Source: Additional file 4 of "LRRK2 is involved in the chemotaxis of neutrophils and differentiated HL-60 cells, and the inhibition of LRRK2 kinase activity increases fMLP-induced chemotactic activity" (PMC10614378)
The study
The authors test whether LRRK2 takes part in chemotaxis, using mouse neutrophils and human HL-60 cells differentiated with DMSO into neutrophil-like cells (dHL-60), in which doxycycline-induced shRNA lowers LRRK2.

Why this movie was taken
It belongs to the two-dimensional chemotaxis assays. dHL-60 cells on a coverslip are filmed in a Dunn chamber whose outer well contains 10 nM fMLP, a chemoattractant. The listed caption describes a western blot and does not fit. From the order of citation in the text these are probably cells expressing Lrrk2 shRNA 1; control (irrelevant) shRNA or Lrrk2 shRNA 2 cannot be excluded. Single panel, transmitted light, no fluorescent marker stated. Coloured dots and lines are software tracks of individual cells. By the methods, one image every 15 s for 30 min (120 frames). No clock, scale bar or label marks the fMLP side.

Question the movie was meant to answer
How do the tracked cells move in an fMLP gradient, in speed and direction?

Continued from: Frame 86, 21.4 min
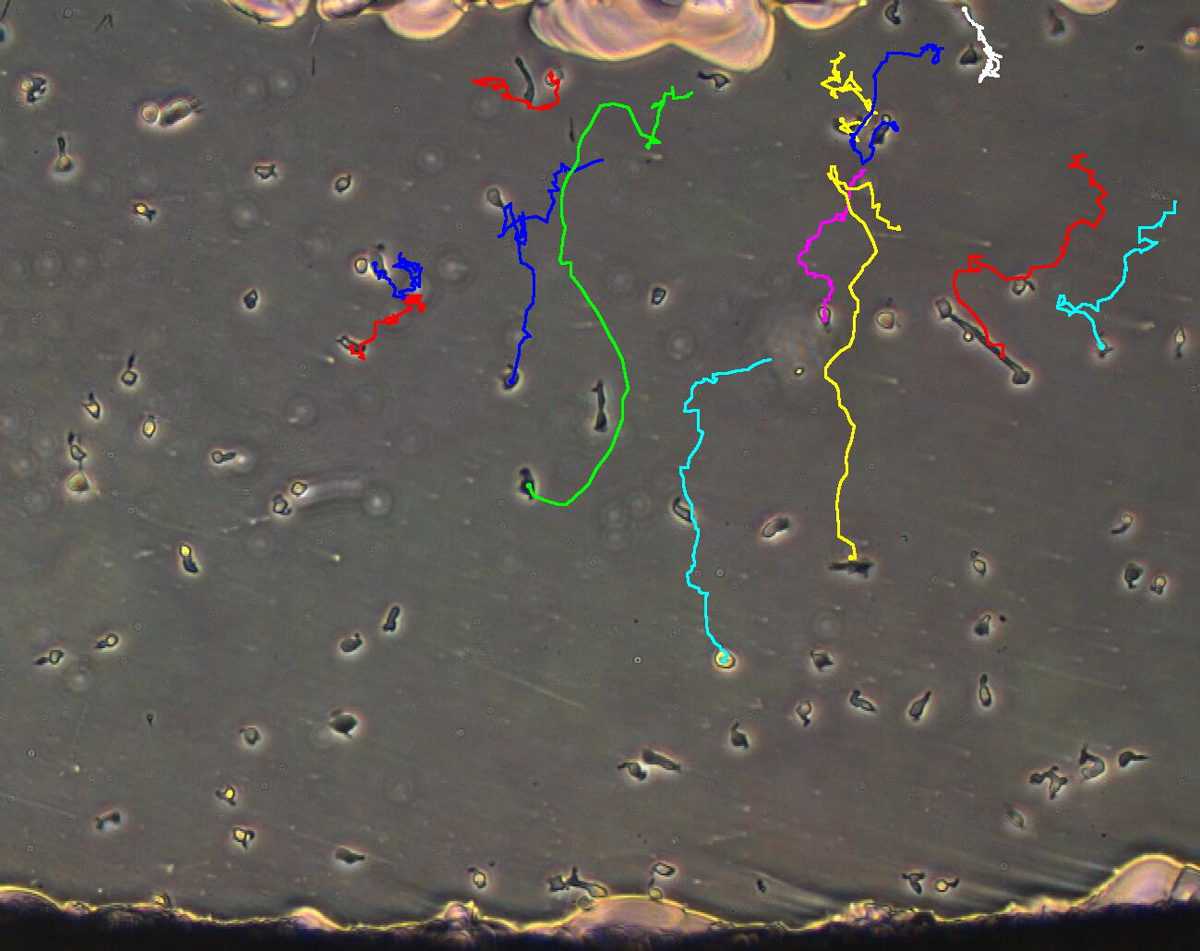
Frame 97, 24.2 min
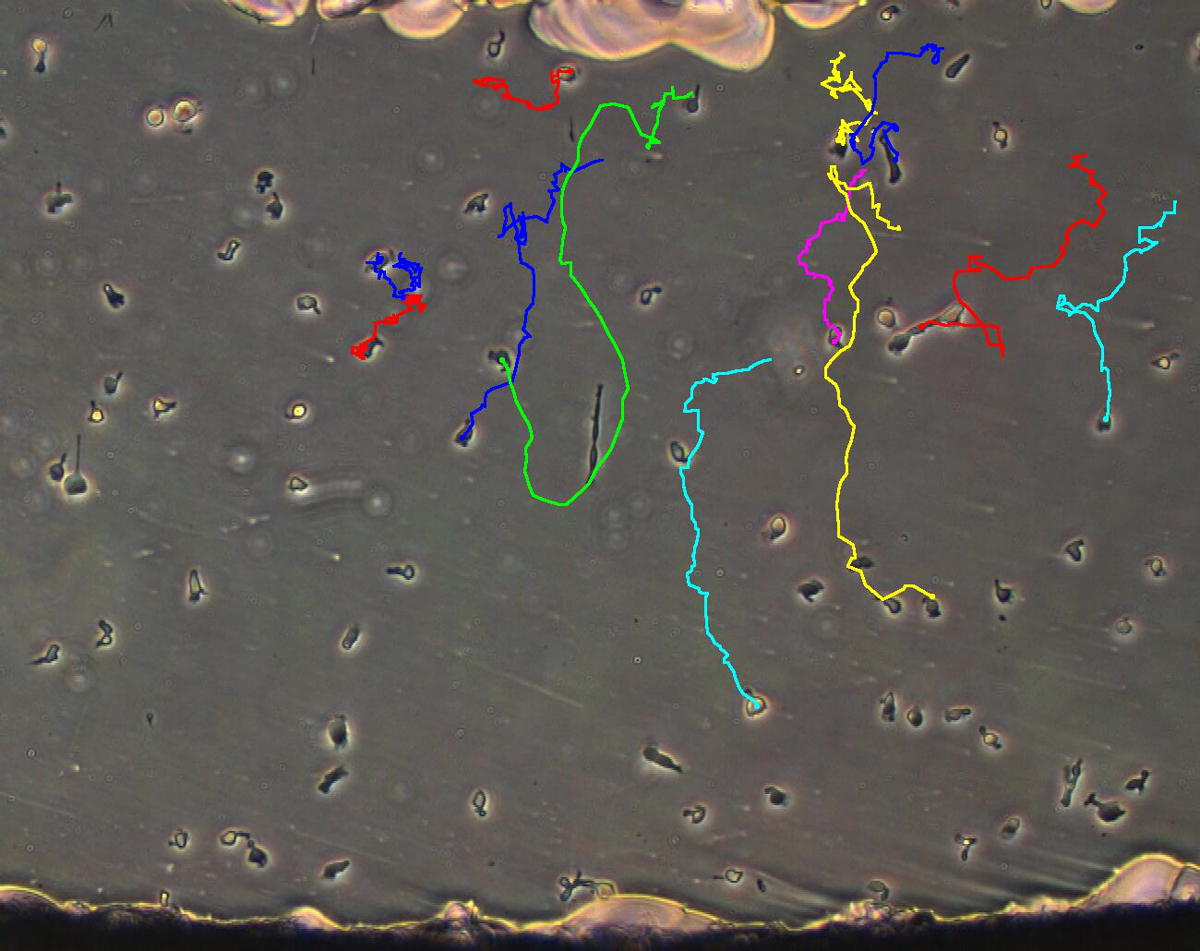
The lean toward the dark border weakens as several runs split in direction, so any gradient bias remains loose. The cell below the pale border turns a slight backstep into a sustained run directly away. Against it, the cell left of mid-field and the one beyond the strand keep running toward the border. The mid-bridge migrator darkens and spreads, then resumes an oblique advance, so its rounding was a reversible pause.

The right-group runner crawls off the motionless flat body, first toward the border and then sideways, so this contact did not hold it. A pale untracked cell appears beside the motionless body within 15 s at 23.7 min, too suddenly for crawling here; it was probably swept in or sank from the medium.

The strand's border-facing end draws in, then its opposite end advances sideways with a thick, dark body and a tapering tail, probably a reversal of front and rear. An untracked spindle extends toward the border while its other end stays put, consistent with protrusion outrunning rear release.

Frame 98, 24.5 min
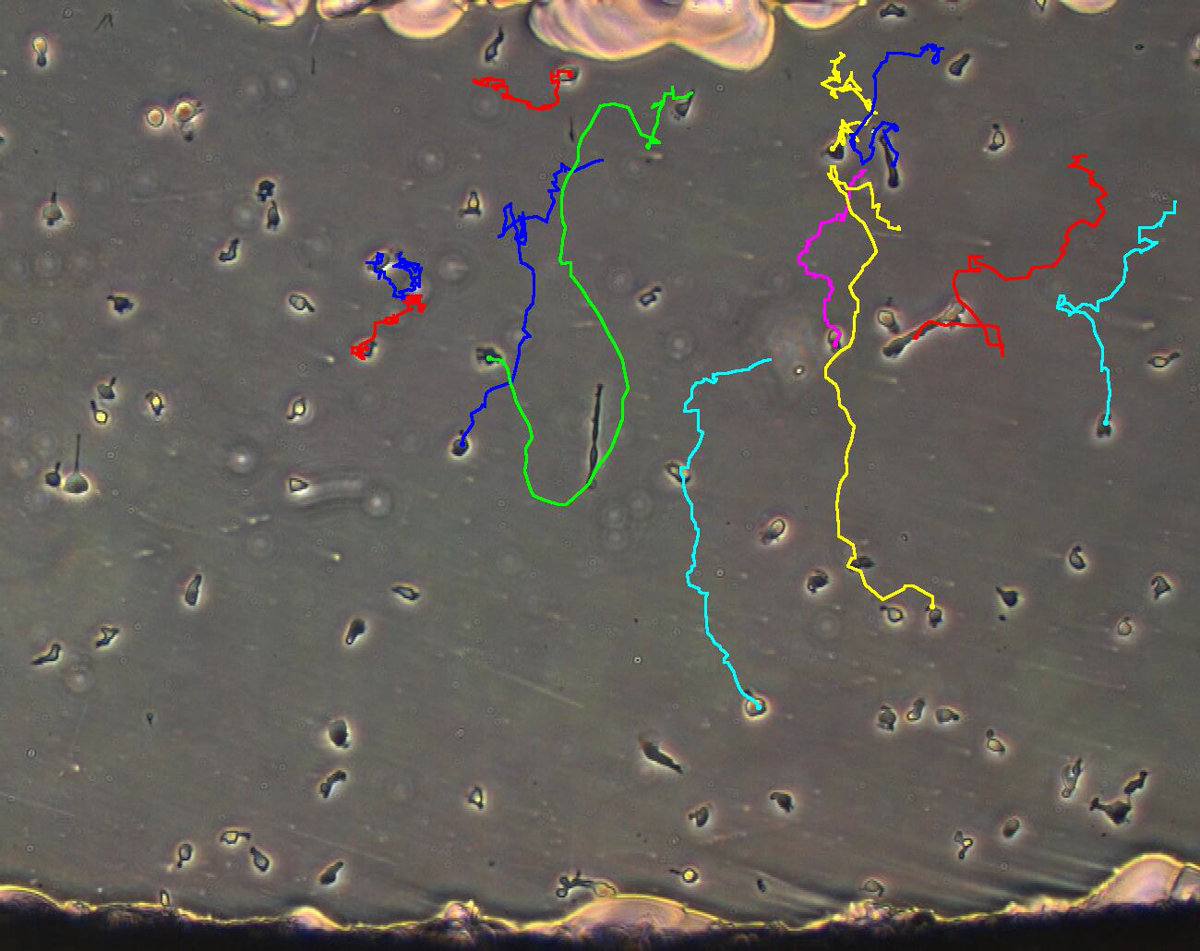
Over these 15 s the cells steer and reshape while keeping the loose lean toward the dark border: most surviving tracked cells take a short step that way, and none moves clearly away. The cell below the pale border turns its run away into a sideways step. The right-group runner turns back toward the border, and the pale cell nearby moves the same way, while the motionless flat body stays where it was. The cell left of mid-field makes only a short border-ward step, and the mid-bridge migrator nearly stalls, round and bright. One 15 s step adds little to the case for gradient reading.

The strand's thick end creeps on sideways with its tapering tail behind, which supports the reversal of polarity.

Near the border, an untracked spindle shortens into a compact body while its neighbour lengthens, so contraction and protrusion are not synchronised. A spread, armed cell reaches out to touch the cell beside it, probably by actin-driven protrusion, though whether it senses that neighbour is unknown.

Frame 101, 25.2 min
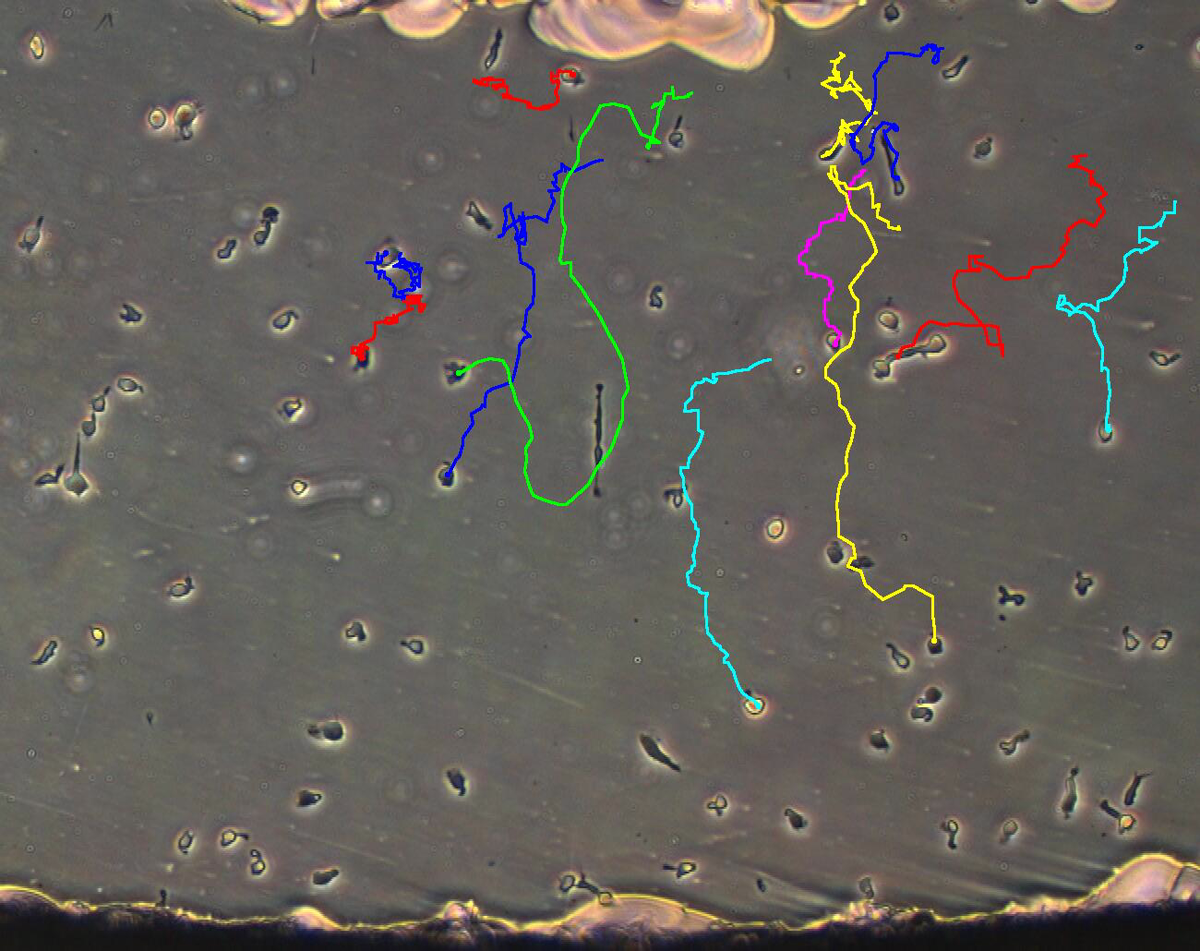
The lean toward the dark border holds, though neighbouring cells still respond differently. The right-group runner turns its short border-ward step into a run directly that way, and the pale untracked cell beside it runs parallel while the motionless flat body stays behind. The cell left of mid-field also keeps running toward the border, and an untracked cell at the far right advances by nearly two body lengths. In contrast, the cell below the pale border continues mainly sideways, and the mid-bridge migrator stays round, bright and stalled.

The strand shortens as its tapering tail draws in and becomes a rounded lobe, leaving a dumbbell that shifts toward the border. Myosin contraction is probably pulling the rear forward, although two linked cells cannot be excluded.

The spread, armed cell gathers into a bright body, so its reach toward its neighbour was brief. Elsewhere, a wedge-shaped cell becomes three-lobed and barely travels, as expected if rival protrusions compete.

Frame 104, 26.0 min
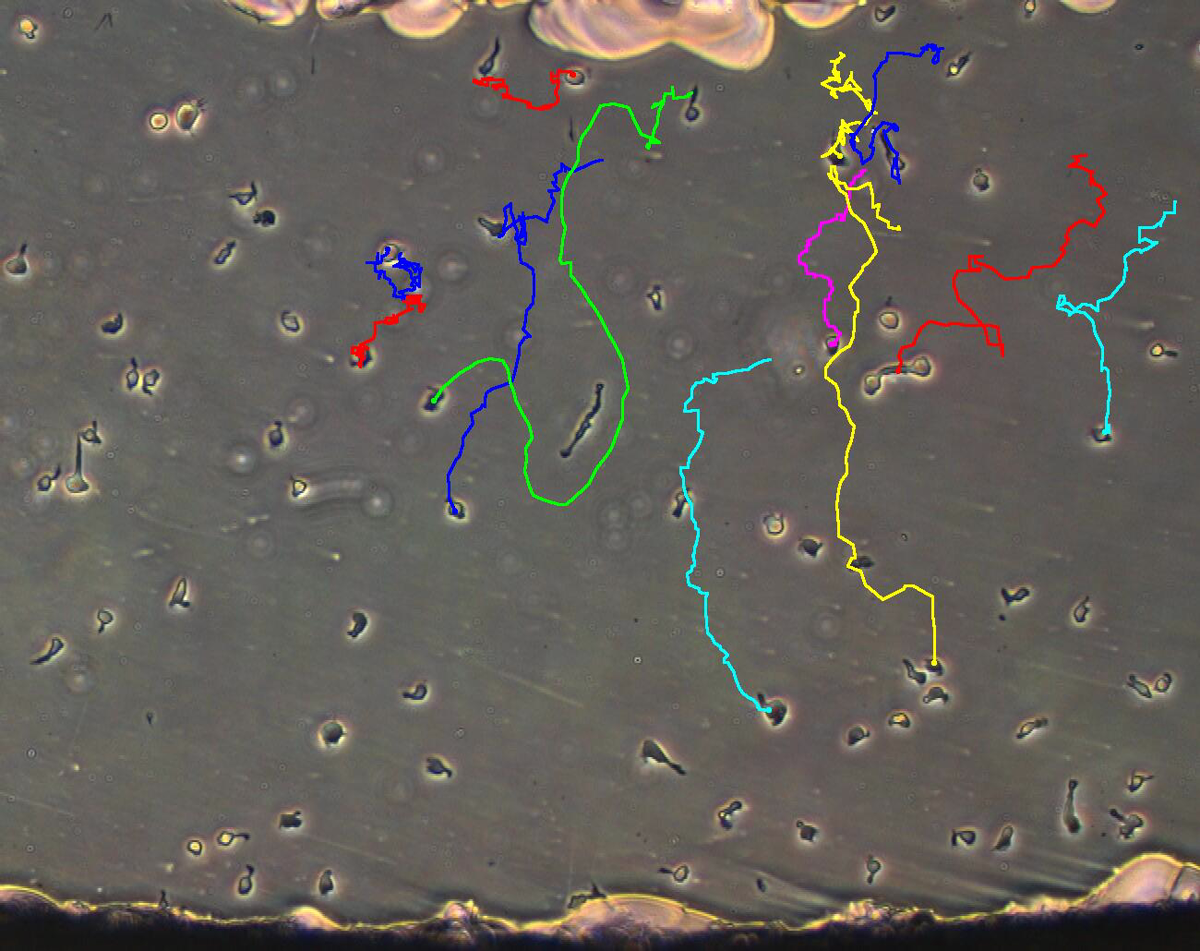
The cells keep the loose lean toward the dark border, with correction and stalling side by side. The cell below the pale border turns from its sideways course obliquely that way. The cell left of mid-field runs on by more than a body length, while the right-group runner slows to a short step as a neighbour closes in beside it; crowding could contribute, but so could a chance pause.

The mid-bridge migrator flattens from round and bright to dark within 15 s, then becomes a broad, uneven crescent while edging sideways. Its stall was again reversible: adhesion and actin-driven spreading probably recovered before directed travel did.

The long, dark untracked spindle holds the end away from the border while its other end, after 25.5 min, swings sideways and the cell shortens. That end probably lost its grip, letting tension draw it in. The strand remains a dumbbell but shifts toward the border with both lobes moving together, so neither end now looks firmly anchored; one cell or two linked cells is still unresolved.

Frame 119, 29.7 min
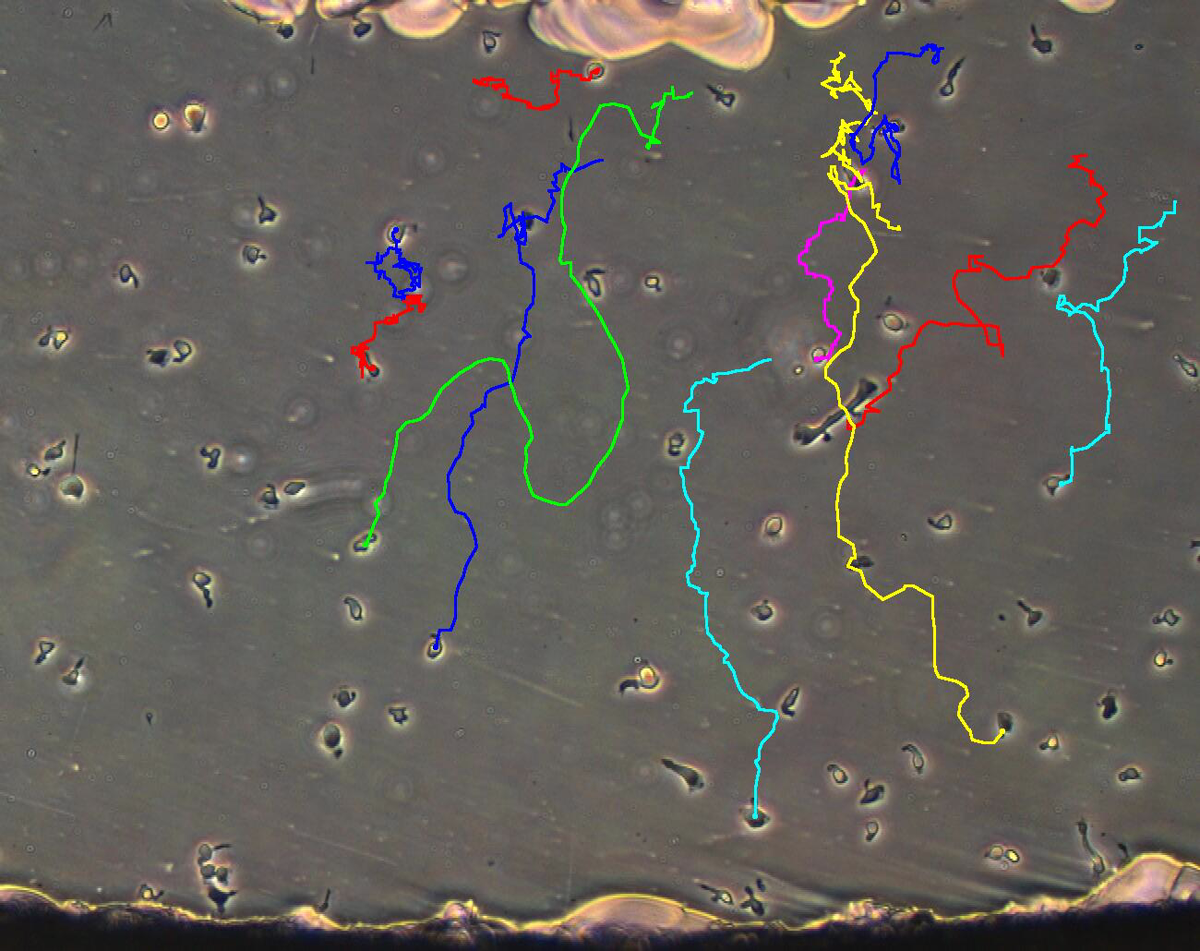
The lean toward the dark border persists, and the best runners hold it for minutes. The cell below the pale border turns its oblique course into a sustained run that way, and the cell left of mid-field keeps pace. The mid-bridge migrator, after a sideways edge, resumes border-ward travel by about 26.7 min, drawing out and compacting before ending broad-fronted; repeated recovery of the same heading supports gradient sensing. The right-group runner instead meanders and finally turns back, while many cells in the far half only shuffle, so the response stays uneven.

The strand bends, gathers into two close lobes by 28.5 min, then flattens and stretches obliquely with a dark, spread lobe at each end, one of them forked. Opposed fronts have probably formed again; one cell or two remains unresolved. The long untracked spindle draws its border-facing end in toward the held one and becomes a compact body by about 28.5 min, consistent with its earlier loss of grip there. It then leaves that spot within 15 s, after 29.2 min, faster than cells crawl here, so it probably detached and was carried. Several untracked cells gather in contact beside the border, perhaps accumulating up-gradient or meeting by chance.

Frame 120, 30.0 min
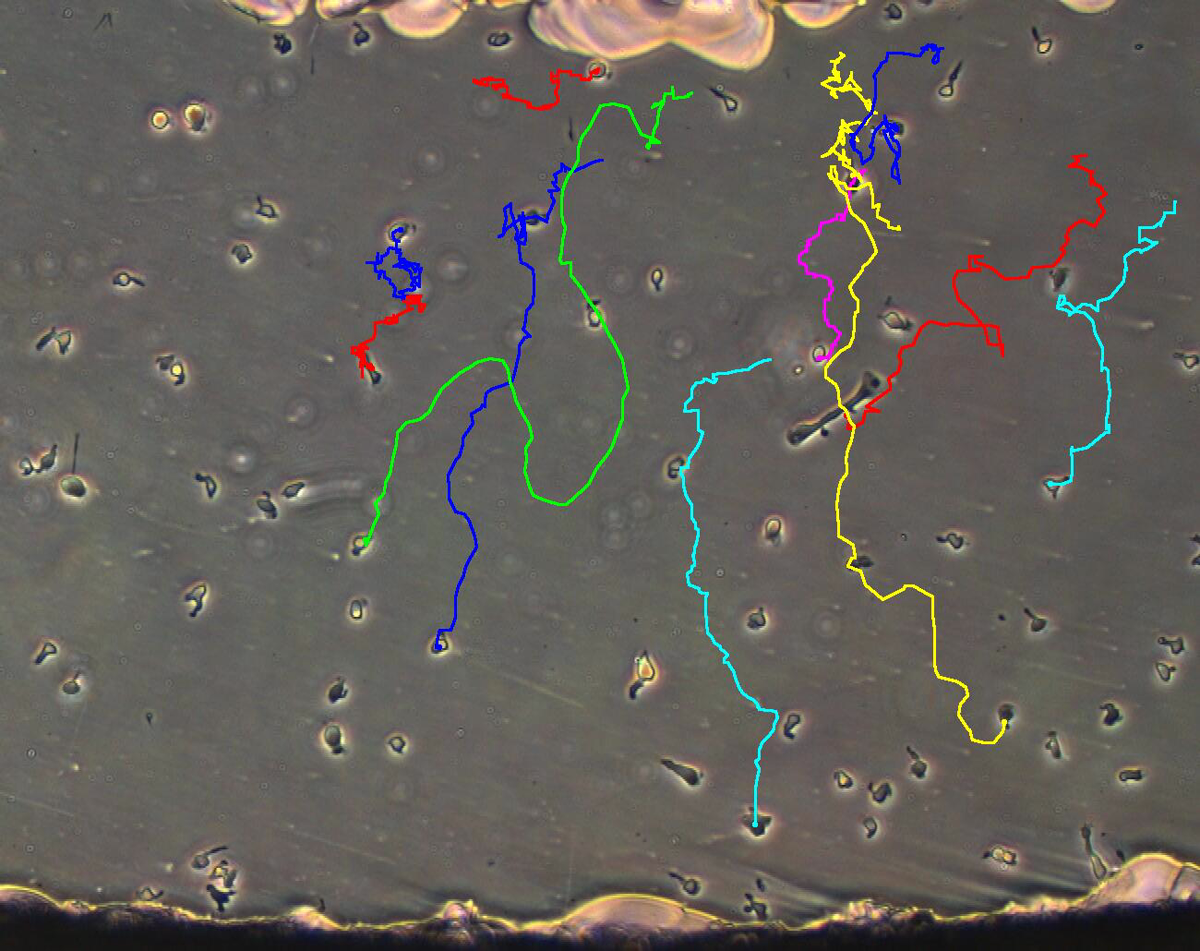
The lean toward the dark border carries into the last 15 s, though the best tracked runners mostly reshape. The cell below the pale border gathers into a rounder, brighter body almost in place, and the cell left of mid-field also barely moves, probably a brief contraction phase. The mid-bridge migrator takes a short step border-ward, while the right-group runner continues its turn away. At least three untracked cells step roughly two-thirds of a body length toward the border, so the bias is not confined to tracked cells.

The strand's side prong shrinks to a small bead while the end beside it extends, and the strand lengthens, as if one of two rival fronts at that end won. An untracked bright cell swings its dark side arm toward the border, probably redirecting protrusion.

Over the whole movie, the long-range runners make net progress that way despite loops and pauses, while others stay local. That fits chemotaxis with loose steering. Without a marked fMLP side or a matched control, it cannot show what LRRK2 loss does.

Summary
DHL-60 cells crawl by pushing an actin-driven front forward and contracting and detaching a rear (mechanism known from other work); an fMLP gradient should bias where the front forms. At 0 min many cells were already polarised, with no common heading. Until about 6.6 min protrusion and retraction mostly changed cell shape, and all cells together shifted toward the dark border by only about 0.06 cell length per minute. From about 7 min separate cells ran across the bridge that way, and this mean shift rose to 0.12–0.2 for the rest of the movie, in all parts of the bridge and with no matching sideways drift.

The runs were interrupted. The mid-bridge migrator rounded and respread several times (about 16.6, 21.4 and 24.5–25.2 min) yet regained its heading. The cell below the pale border ran that way until about 20 min, turned back by 24.2 min, then resumed its border-ward course. Other cells shuffled throughout. One strand, with an active lobe at each end, grew from two branches of a single apex, bent, slipped, shortened and stretched again. By 30 min the long-range runners had made net progress toward the dark border.

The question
Partly answered. Of 21 tracks, 12 survive to the end, and ten of these finish nearer the dark border. The mid-bridge migrator ends about 13 typical cell lengths away on a fairly direct path (net distance 0.85 of its path, sampled each minute); the other three long runners score 0.56–0.77. These runners cover 0.5–0.9 cell length per minute, the shufflers about 0.2–0.3. Without a scale bar I cannot give absolute values.

This fits loose chemotaxis. The fMLP side is unmarked, but cells also shift toward the corresponding edge in three other dHL-60 movies of the paper, which makes that the likely fMLP side. The mean shift is roughly twice as strong in the vehicle and MLi-2 movies (Additional files 6 and 7) and similar in Additional file 3, whose condition is uncertain. With one movie each, an uncertain shRNA and lost tracks, this cannot show what LRRK2 does.

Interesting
First, the cell below the pale border makes a smooth, wide U-turn (tracks at 24.2 and 30.0 min). Its polarity may persist while gradient steering is weak. The turn is clear, the cause uncertain; in other work HL-60 cells make U-turns when PI3K is activated at their backs (PMC10553818). Imaging a Rac or PI3K reporter alongside a fluorescent gradient tracer, with uniform fMLP as a control, would test this.

Second, several cells become very long. The strand looks like two opposed fronts that neither resolve nor separate (6.6–10.6 and 29.7 min), while an untracked spindle at 24.2 min looks more like slow rear release. In neutrophils, membrane tension normally prevents secondary fronts (PMC4900667), so perhaps it fails here; two linked cells remain possible. Similar long cells appear in the vehicle movie and in Additional files 3 and 7, so the shape is not special to this condition. Membrane and nuclear labels with myosin and integrin imaging would help.

Third, runners and shufflers coexist in the same region. Uneven DMSO differentiation, receptor level or knockdown could explain this, but so could chance, since one long shuffler later ran. Tracking cells labelled for CD11b or formyl peptide receptor, with a knockdown reporter, could distinguish these.

